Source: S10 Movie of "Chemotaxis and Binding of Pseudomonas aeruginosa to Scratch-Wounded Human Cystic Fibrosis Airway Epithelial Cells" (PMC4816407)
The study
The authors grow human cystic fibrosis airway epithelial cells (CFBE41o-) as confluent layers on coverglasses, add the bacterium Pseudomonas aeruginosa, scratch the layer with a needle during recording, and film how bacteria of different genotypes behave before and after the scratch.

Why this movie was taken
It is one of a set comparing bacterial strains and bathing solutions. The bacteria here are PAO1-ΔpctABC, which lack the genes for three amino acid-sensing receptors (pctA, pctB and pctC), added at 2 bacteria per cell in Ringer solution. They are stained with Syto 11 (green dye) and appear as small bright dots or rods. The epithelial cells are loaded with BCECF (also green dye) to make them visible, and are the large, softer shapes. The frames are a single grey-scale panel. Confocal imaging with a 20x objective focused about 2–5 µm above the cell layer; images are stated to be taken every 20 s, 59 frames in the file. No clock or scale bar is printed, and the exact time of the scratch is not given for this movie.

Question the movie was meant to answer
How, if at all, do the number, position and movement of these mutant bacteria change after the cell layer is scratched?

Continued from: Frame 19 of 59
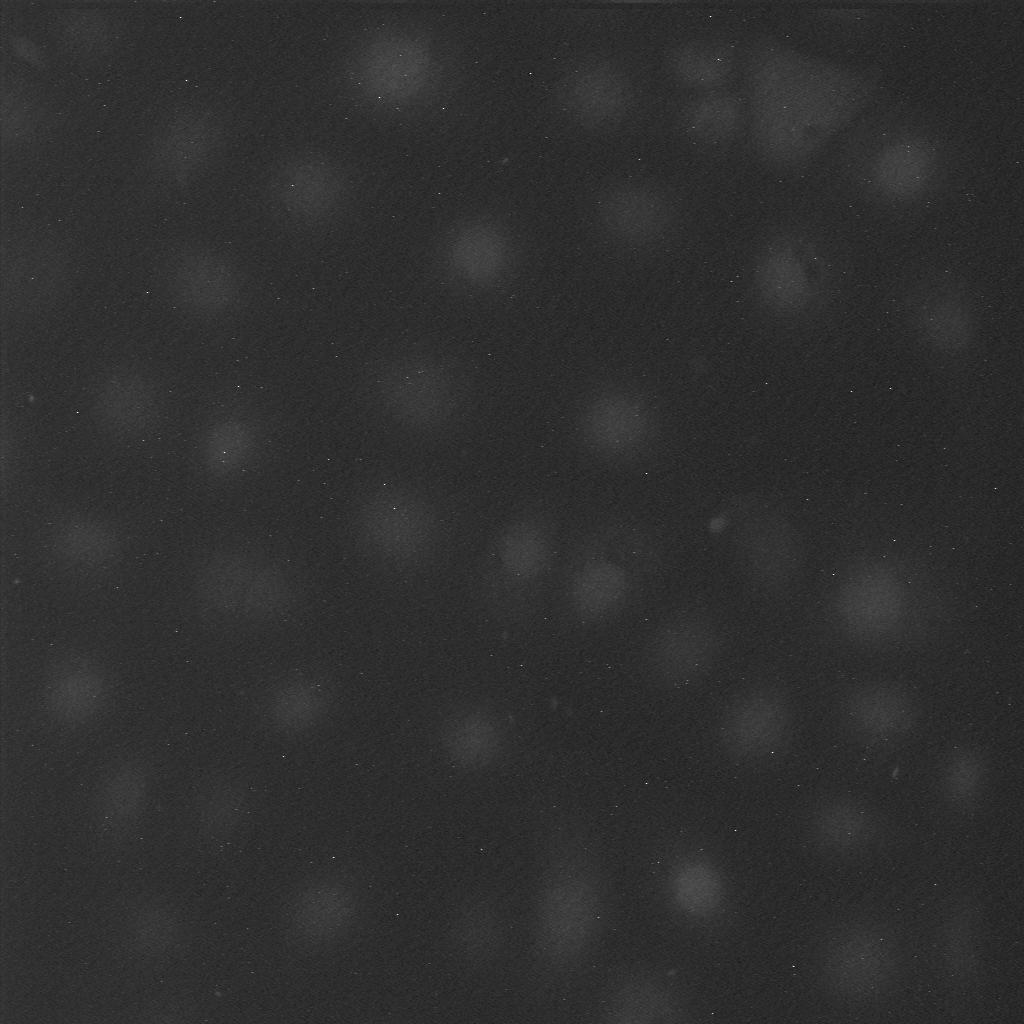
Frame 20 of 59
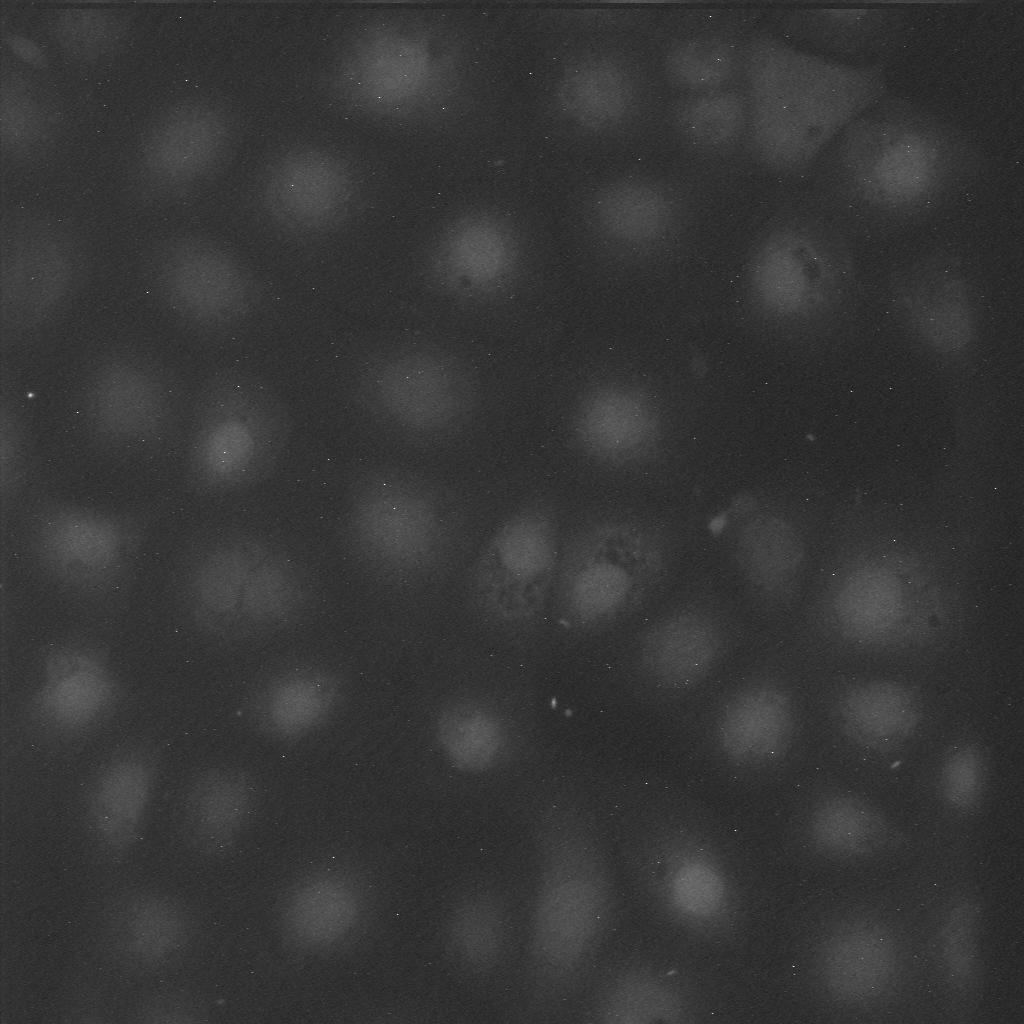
The mutants still divide into held and passing bacteria above an intact epithelium, with no gathering. The tilted rod among the small cells at right stays within about a body length of its position but swings to a shallower angle, which suits pivoting on a loose contact better than the release by flow I offered last time. The rod above the upper central bright cell, the close pair and the dot by the lowest cell also hold. A rod now lies just under the right-hand vacuolated cell; it may be the faint passer-by carried rightward or a new arrival. Another faint dot appears over the large dark area.

The epithelial cells regain BCECF signal, and their vacuoles and probable nuclei sharpen without changing place. A small drop of the focal plane toward the layer probably explains this, so focus likely contributed to the previous dimming, and newly detectable bacteria need not be recruits.

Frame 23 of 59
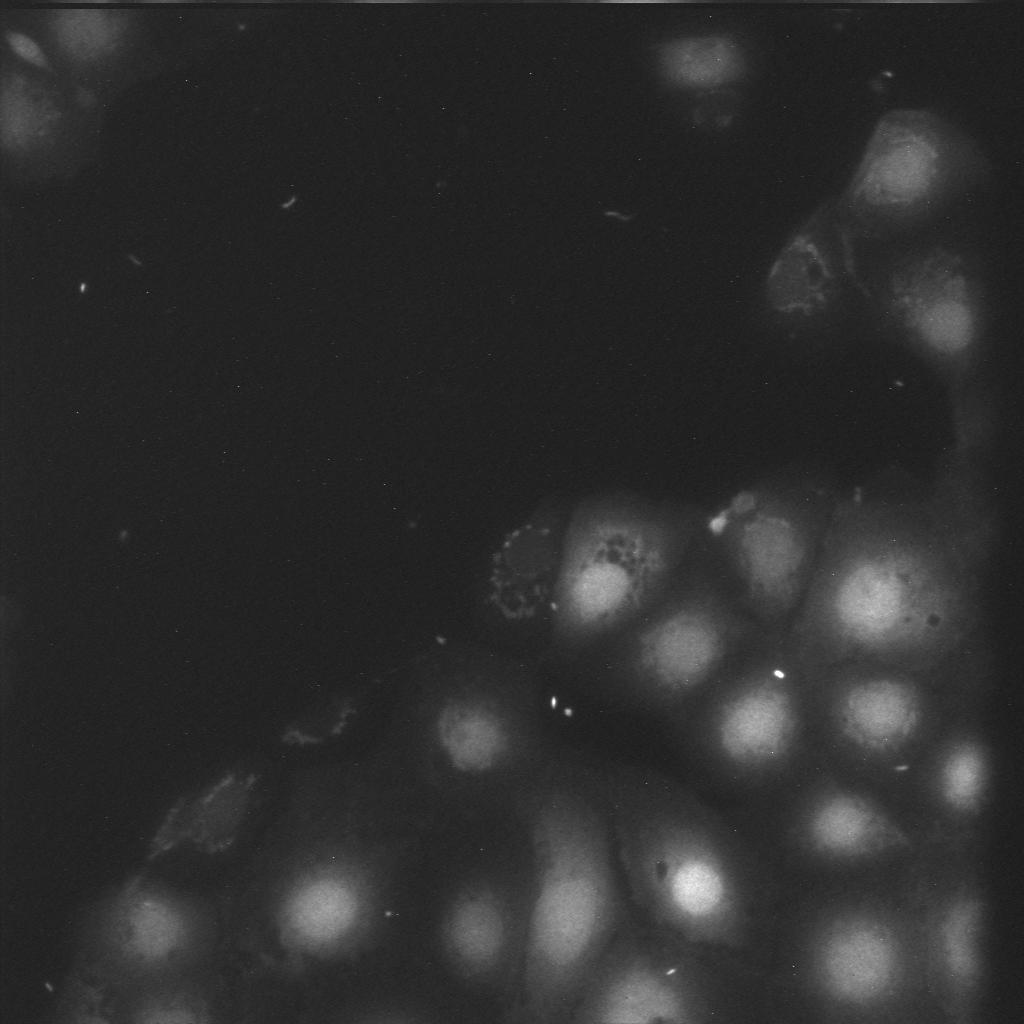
The needle has wounded the epithelium between the last two frames, stripping most cells from the upper left and centre and leaving a ragged margin. Several margin cells, including the left and upper-right vacuolated ones, stay in place but have lost their diffuse BCECF. Their membranes have probably torn, spilling dye and presumably amino acids and other small metabolites; the grainy ring around each dark nucleus is probably signal held in organelles. Cells just behind them keep BCECF and look sealed. Everything there, including the anchored bacteria, brightens and sharpens together, so focus or detection changed too.

The mutants are not yet gathering at the leaking cells. The close pair and the dot by the lowest cell survived the disturbance in place, and the rod among the right-hand cells remains nearby. About half a dozen others lie scattered over the denuded area, some curved or streaked as if moving during the scan. Needle-driven flow could have carried them there, and the darker background makes them easier to see, so this is not evidence of chemotaxis.

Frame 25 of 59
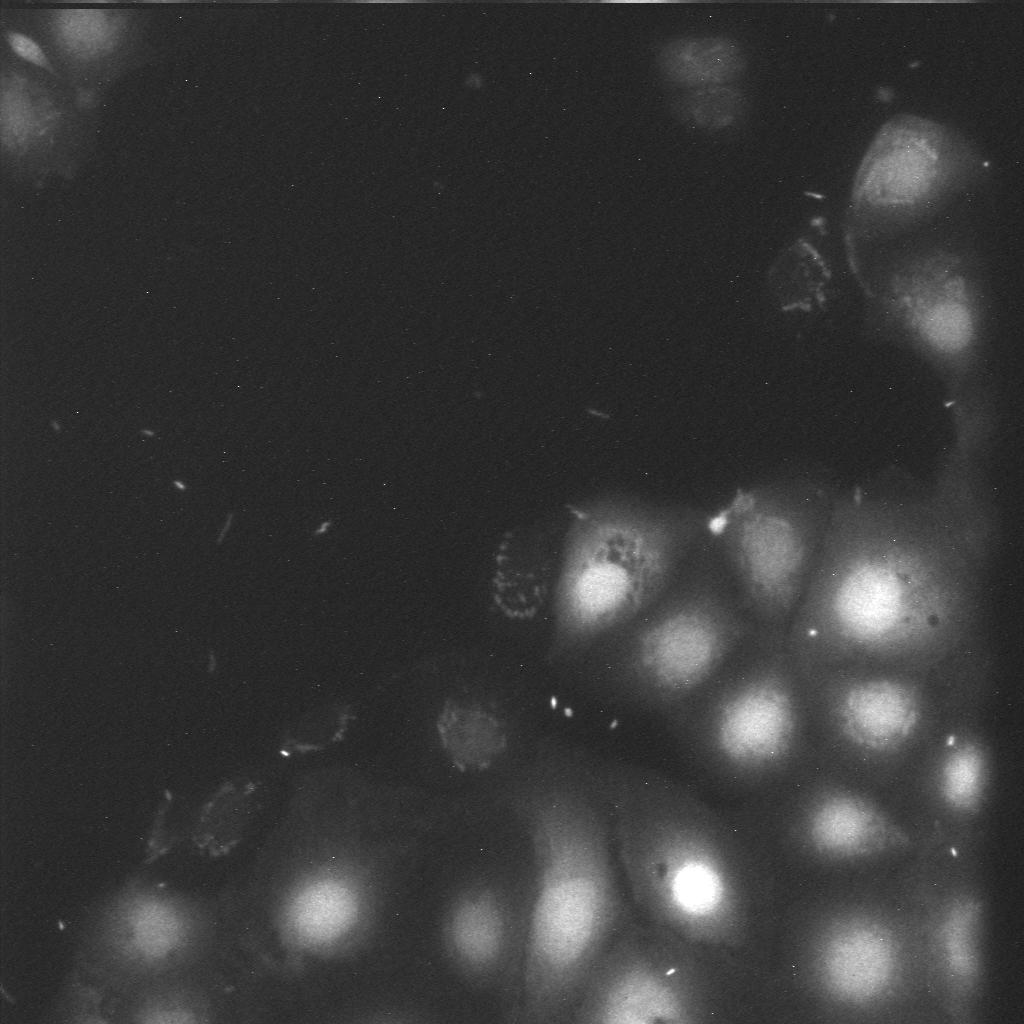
The injury is still developing after the needle's passage: a margin cell left of the anchored pair loses most of its diffuse BCECF over 40 s, ending as a grainy disc around its nucleus. Its intact neighbours brighten over the same period, so this is not lower detection. Its membrane probably tore or failed late, letting dye and presumably small metabolites escape. One isolated cell at the top also dims, perhaps leaking more slowly, and the already torn cells fade to granular remnants. Cells behind the margin look sealed.

The mutants become somewhat more numerous in view, mainly as a loose group of about six over the denuded area at left. Their mixed angles and distance from the leaking cells fit arrival by swimming or residual flow, not convergence on a source. A few lie close to damage: one bright dot at a torn lower-left remnant, and a rod and a fainter body beside the torn upper-right cell, where a dot also appeared 20 s earlier. These are too few to show attraction. The close pair and the lowest-cell dot stay attached.

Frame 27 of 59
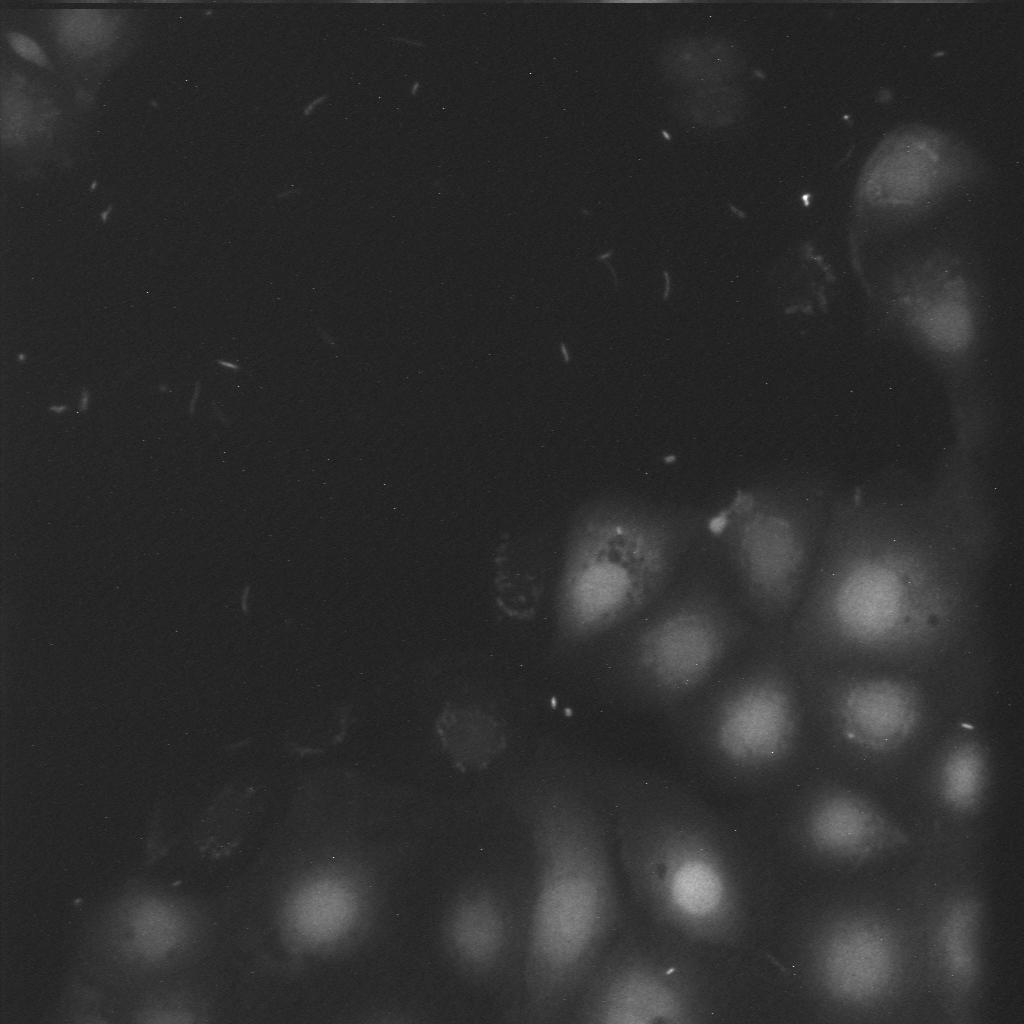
The mutants are becoming more numerous over the wound, from roughly fourteen detectable over the denuded area to about twenty in 40 s, while few lie over the intact cells. Detection falls in the last 20 s, dimming the epithelium and the anchored pair together, so greater sensitivity cannot explain the rise. A slight upward focus shift could reveal more suspended bacteria, and the dark background still favours spotting them.

Many rods look curved or streaked at mixed angles, unlike the compact drifting dots before the scratch, which suggests active swimming during the scan more than uniform drift. They spread widely rather than surrounding torn cells: several pass near the lower-left remnants after 20 s, then most are gone. This could be early attraction through remaining receptors, since stripped cells probably released metabolites there, but residual mixing from the needle would look similar.

The isolated cell at the top becomes very faint, perhaps still leaking BCECF, though the general dimming contributes. The upper-right margin cell starts to draw in its free edge, probably by recoil or contraction after losing its neighbours. The close pair and lowest-cell dot remain attached.

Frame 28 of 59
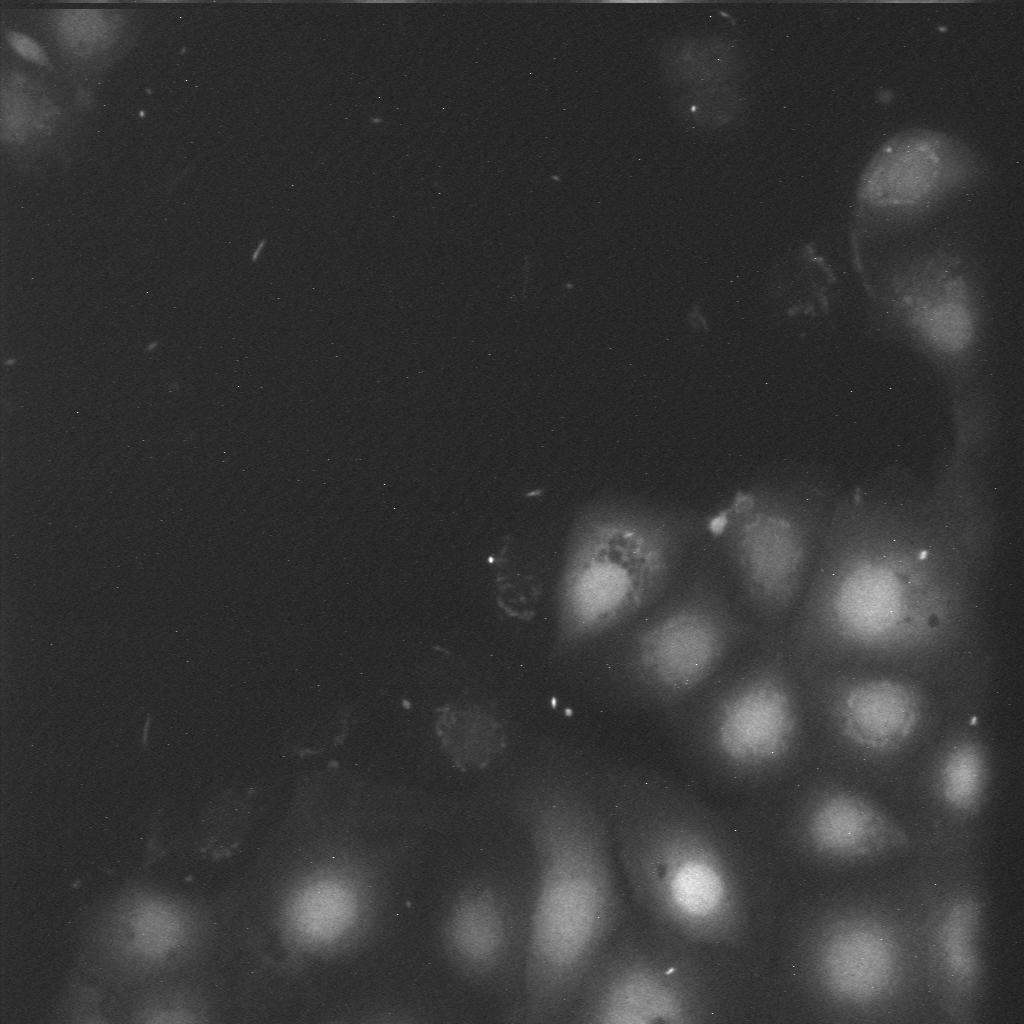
The mutants' rise over the wound does not hold: detectable bacteria fall by about a third in 20 s, to roughly fifteen, although detection is higher. Almost none of the rods over the denuded area can be matched to its previous position, and fewer look curved or streaked, so they keep passing through the focal plane rather than settling.

Several now lie close to damaged cells. One bright dot touches the torn remnant left of the vacuolated cell, two or three are near the granular cell below it, and one is over the faint isolated cell at the top. Attraction through remaining receptors is possible, but the bright dot near the torn upper-right cell has gone, so these may be brief encounters. A rod by the small right-hand cell stays but changes angle, as if pivoting on a loose contact. The close pair and lowest-cell dot remain attached.

The isolated cell loses little more BCECF relative to its intact neighbours, which retain theirs, so no new membrane failure is visible.

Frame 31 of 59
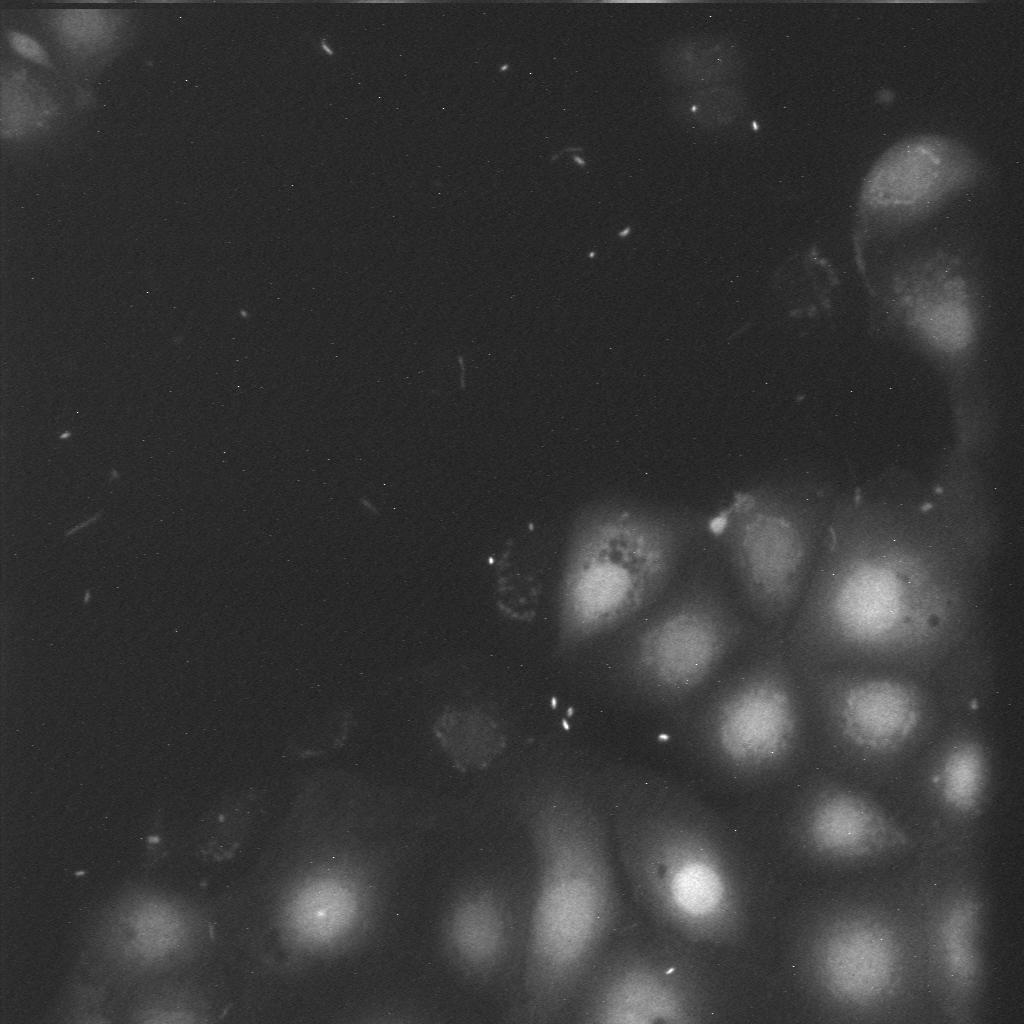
Some mutants are now being held on or near the surface, but the population as a whole is still passing through rather than gathering at damage. A third bacterium joins the anchored pair and keeps its place for 40 s, so unlike the earlier visitor it has probably adhered. The dots at the torn remnant left of the vacuolated cell and over the faint isolated cell have held for 60 s; if they are bacteria, these were more than the brief encounters I allowed for. Another dot stays over an intact lower-left cell, and one in the open wound below the isolated cell wavers within one or two body lengths for 40 s, so lingering is not confined to leaking cells. The open-wound one may be loosely tethered or simply not swimming.

Over the denuded area, numbers dip and then climb to nearly twenty, close to the earlier peak. Rods still differ in position and angle between frames, and some are curved or streaked, consistent with continued swimming. A rod beside the small right-hand cell may have lingered, but a streak there makes its identity uncertain.

Intact cells retain BCECF, with no new rupture, and the upper-right margin cell continues to round up as its free edge retreats. Chance encounters followed by adhesion explain these few captures as well as chemotaxis through remaining receptors.

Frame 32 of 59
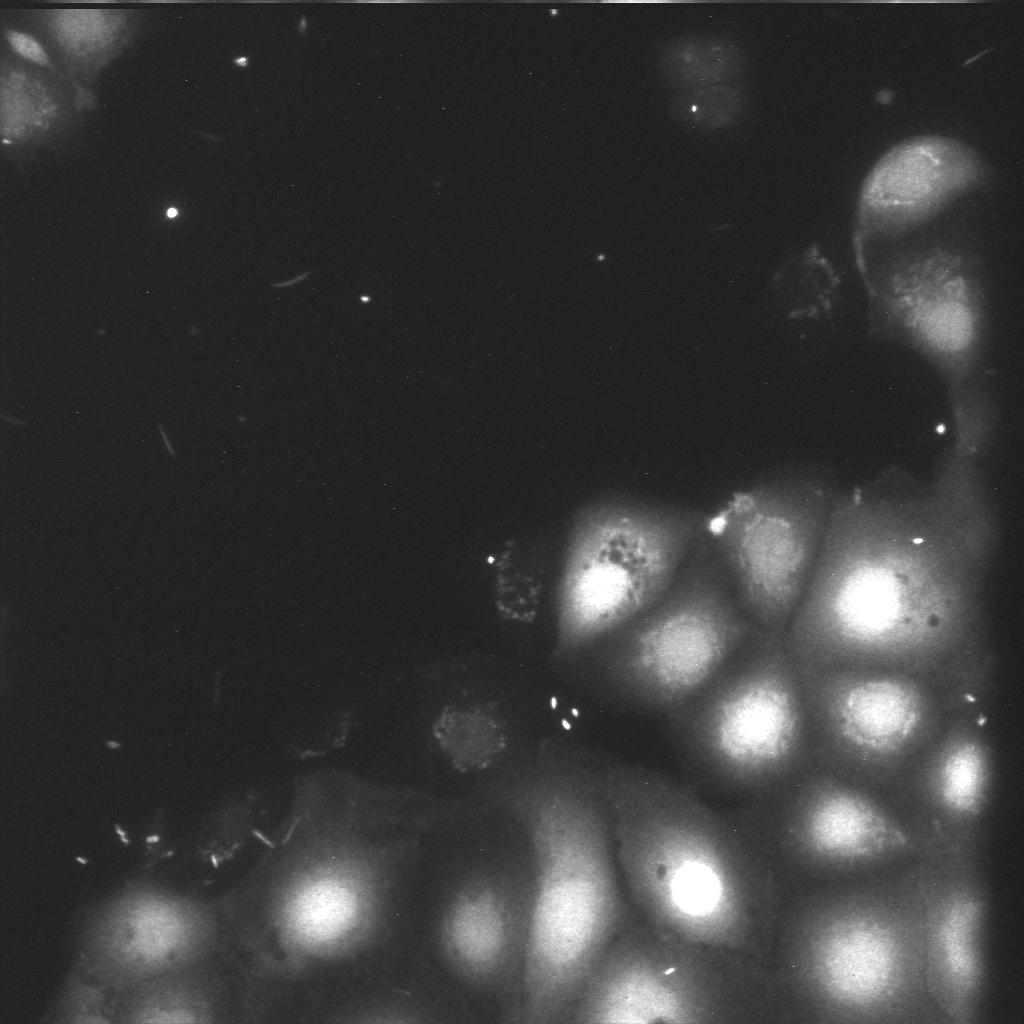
The mutants now form their first distinct local group beside damaged tissue. About seven rods lie among the torn lower-left remnants and the margin of the intact cells there, where 20 s earlier only two or three were clear; one bright dot in the group has kept its place, so it is probably attached. Epithelium and attached bacteria brighten together, and thin cell margins emerge, so better detection or a lower focus may reveal some rods already near the surface. Yet the open wound shows no matching rise.

The rods point in mixed directions, as swimmers arriving individually might. Remnants probably leak metabolites other receptors can sense, but surface trapping or chance could also concentrate them, and one frame cannot show whether they stay.

Holding remains selective: the anchored trio and the dots at the torn remnant beside the vacuolated cell, the isolated top cell and the lowest cell persist, while a bright rod right of the trio has left. The dot over the intact lower-left cell is no longer distinguishable, perhaps masked by brighter BCECF. No new cell rupture is visible.

